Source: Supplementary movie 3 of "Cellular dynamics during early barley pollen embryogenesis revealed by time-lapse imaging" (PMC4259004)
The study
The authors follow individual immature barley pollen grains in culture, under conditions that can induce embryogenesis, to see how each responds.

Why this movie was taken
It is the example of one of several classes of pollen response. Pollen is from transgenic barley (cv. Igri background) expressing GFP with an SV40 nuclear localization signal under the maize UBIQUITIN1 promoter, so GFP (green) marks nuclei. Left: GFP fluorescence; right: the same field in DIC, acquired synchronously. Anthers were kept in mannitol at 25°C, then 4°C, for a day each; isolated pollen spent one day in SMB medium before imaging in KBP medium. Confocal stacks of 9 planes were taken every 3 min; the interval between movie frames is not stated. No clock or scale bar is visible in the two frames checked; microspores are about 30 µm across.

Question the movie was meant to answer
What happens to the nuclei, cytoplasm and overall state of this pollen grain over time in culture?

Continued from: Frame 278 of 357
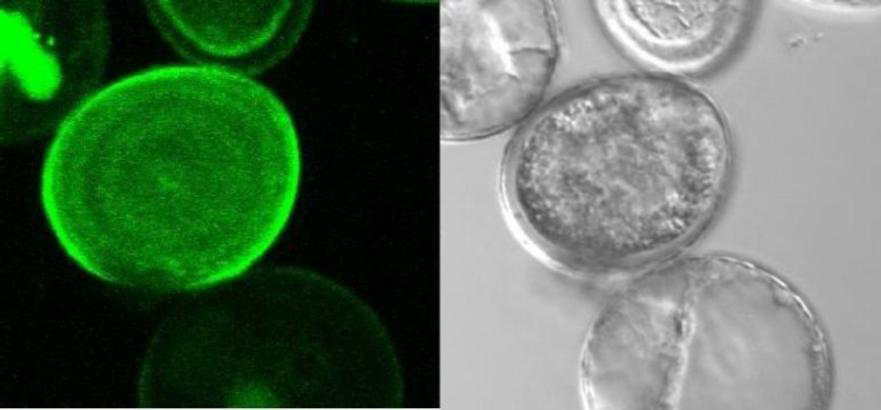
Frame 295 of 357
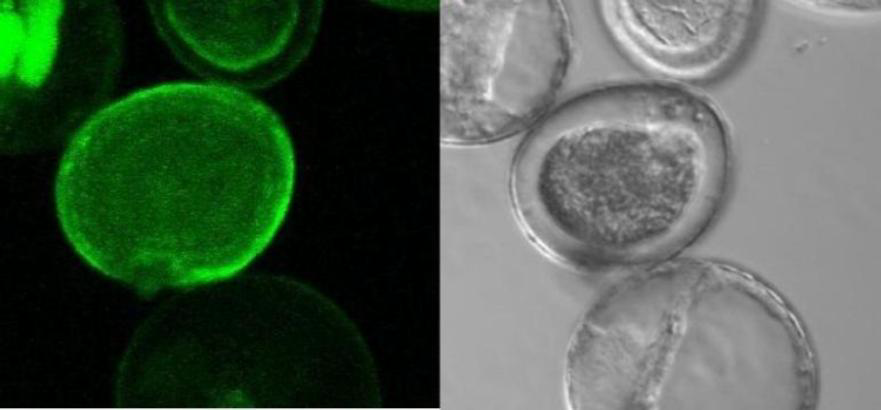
The protoplast is now almost certainly dead. It completes its collapse within the first three frames, condensing into a dark, granular mass well clear of the wall, then stays virtually motionless. It shows no regained volume, nuclei or cytoplasmic strands, which argues against reversible plasmolysis. Only small particles in the surrounding gap shift slightly, perhaps by Brownian motion.

The GFP-channel signal dims mostly early, then levels off, and still fills the wall's outline rather than concentrating in the shrunken mass. Soluble GFP has therefore probably leaked through a failed plasma membrane, leaving residual protein plus wall autofluorescence. The faint plume outside the pore contracts into a small bump on the wall, as if some contents had been pushed out there. The earlier concentric rings and central patch fade too; they may have been the curved surface sampled in successive planes.

The left neighbour keeps bright, elongated nuclei and rearranges its cytoplasm beside a large vacuole, so death remains specific to this grain.

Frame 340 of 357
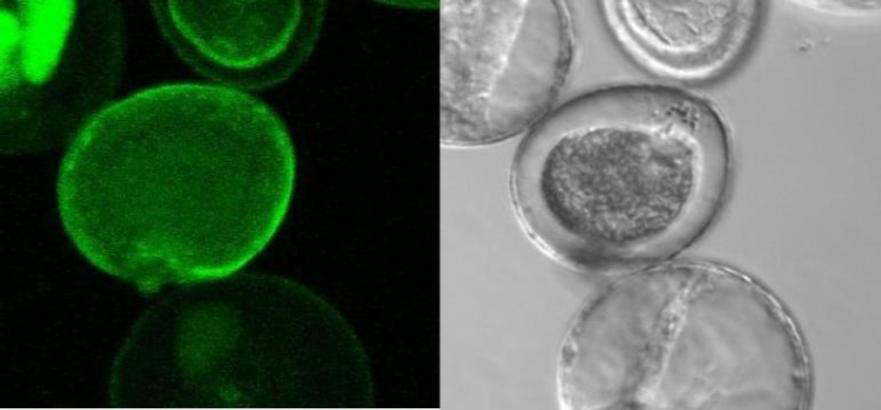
The dead grain does almost nothing more, which makes recovery very unlikely: its condensed protoplast keeps its shape, and no NLS-GFP nucleus returns. Loose particles in the gap gather early into a clump and then only jostle, probably debris aggregating passively. The signal filling the wall's outline and the bump at the pore barely change, so any major leak has ended. Freely soluble GFP should keep escaping, so trapped GFP or death-related autofluorescence is plausible. Living neighbours' walls are much dimmer, which weakens my appeal to ordinary wall autofluorescence.

The lower neighbour remains active. A broad, diffuse GFP patch gradually brightens on one side of its granular partition while the cytoplasm and vacuole there are remodelled. This is probably an out-of-focus nucleus moving closer to the imaged plane, or GFP-rich cytoplasm. The partition keeps its course throughout, favouring a wall over a transient sheet without proving it. The left neighbour's bright nuclei shift and tilt without dispersing, so no mitosis is seen.

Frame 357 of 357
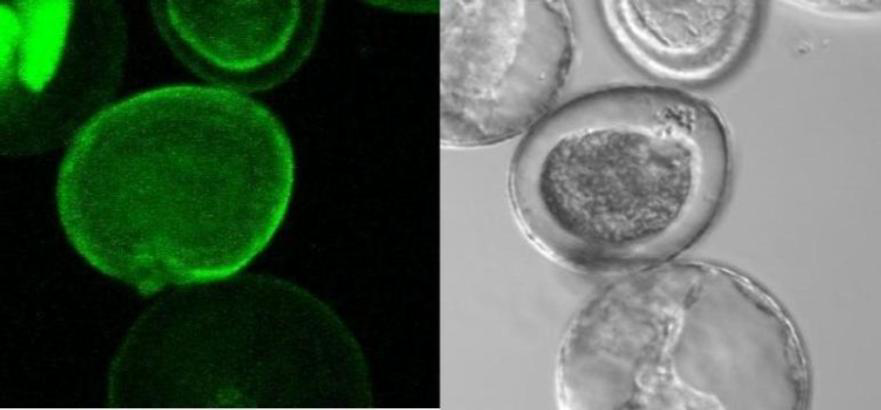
The dead grain stays inert to the end: its condensed protoplast does not re-expand, no NLS-GFP nucleus returns, and the signal within the wall and at the pore persists. The microspore nucleus divided once into two similar daughters, suggesting a start toward embryogenesis, but the cell swelled, collapsed and died without visible further nuclear division or proven cytokinesis. Osmotic or stress-related failure is plausible; the movie does not identify the cause.

Its neighbours remain active. In the lower grain, the diffuse GFP patch elongates and tilts, then vanishes abruptly by frame 355. Cytoplasmic signal on the same side of the partition rises slightly over the last frames, and the cytoplasm there turns coarsely granular, much as when this grain first divided. Mitotic envelope breakdown is therefore as likely as a nucleus leaving the imaged depth, but the movie ends before daughters could appear. The partition bends and forks around a rounded body, so my wall reading at frame 340 now looks weaker than a mobile cytoplasmic sheet. The left neighbour forms and loses strands across its vacuole while keeping its nuclei bright.

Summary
A barley microspore normally divides asymmetrically into a vegetative and a generative cell; stress treatment can instead trigger a symmetric division and embryogenesis. The frame interval is unstated, so times are frame numbers. At frame 1 NLS-GFP marked a single nucleus beside a large vacuole; the bright lens in the wall was the autofluorescent germination pore, which bleached along with the rest of the wall by about frame 56. The nucleus moved to the side opposite the pore, lost its GFP to the cytoplasm at frame 84 and reappeared as two similar nuclei at frames 87–88, which refilled by frame 89. These stayed paired as cytoplasm carried them along the wall and, around frames 144–172, across the grain's face to the pore. From about frame 200 a thin line separated them. From frames 229 to 270 the cell swelled, its cytoplasm turned granular and nuclear GFP weakened. DIC shows abrupt collapse at frame 276; both nuclei had lost GFP by frame 277, with faint haze outside the pore. The protoplast shrank from its wall from frame 278 and stayed inert to frame 357. Neighbours remained active, and some regained discrete nuclei after GFP dispersal, consistent with mitosis.

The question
The movie answers this largely. The microspore nucleus divides once (frames 84–89), most likely first pollen mitosis with a symmetric outcome; the daughters remain separate but closely associated, and the vacuolated grain swells, collapses and almost certainly dies (frames 276–295). Barley embryogenesis can begin with a symmetric microspore division (PMC4493395), but no further division or multicellular structure followed, which fits the authors' label for this movie, non-embryogenic type II. The line between the nuclei recurs from about frame 200 to 248, so the cell may have been partitioned, but a wall is unproven. No generative cell is seen: in the authors' movie of bi-cellular pollen, the two nuclei are distinct from an identical pore signal. The cause of death is not shown, and no viability dye was used.

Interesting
First, the grain widened by about half, then returned close to its starting width after collapse, assuming constant magnification. Much of the swelling may therefore have been elastic stretching under turgor rather than permanent wall growth. GFP haze outside the pore at collapse suggests that it gave way there; in the authors' bi-cellular movie, a swollen grain also collapses, with contents visible outside its pore. Moderate confidence; test with calibrated 3D volumes, osmotic shifts and a wall stain.

Second, nuclear GFP weakened as diffuse signal rose before collapse, while a neighbour stayed bright. Failing nuclear import or envelope integrity could foreshadow death, and might predict which grains are lost. Low to moderate confidence from one grain, because focus and saturation interfere; test with nuclear-envelope and chromatin markers, a viability dye and many grains.

Third, the daughter nuclei travelled far as a pair, repeatedly overlapping and separating, and came to rest near the pore. A shared cytoskeleton could link them, within one cytoplasm or two thinly bounded cells. High confidence in the movement, low in the mechanism or any attraction to the pore; test with actin, microtubule and membrane reporters, plus latrunculin or oryzalin.

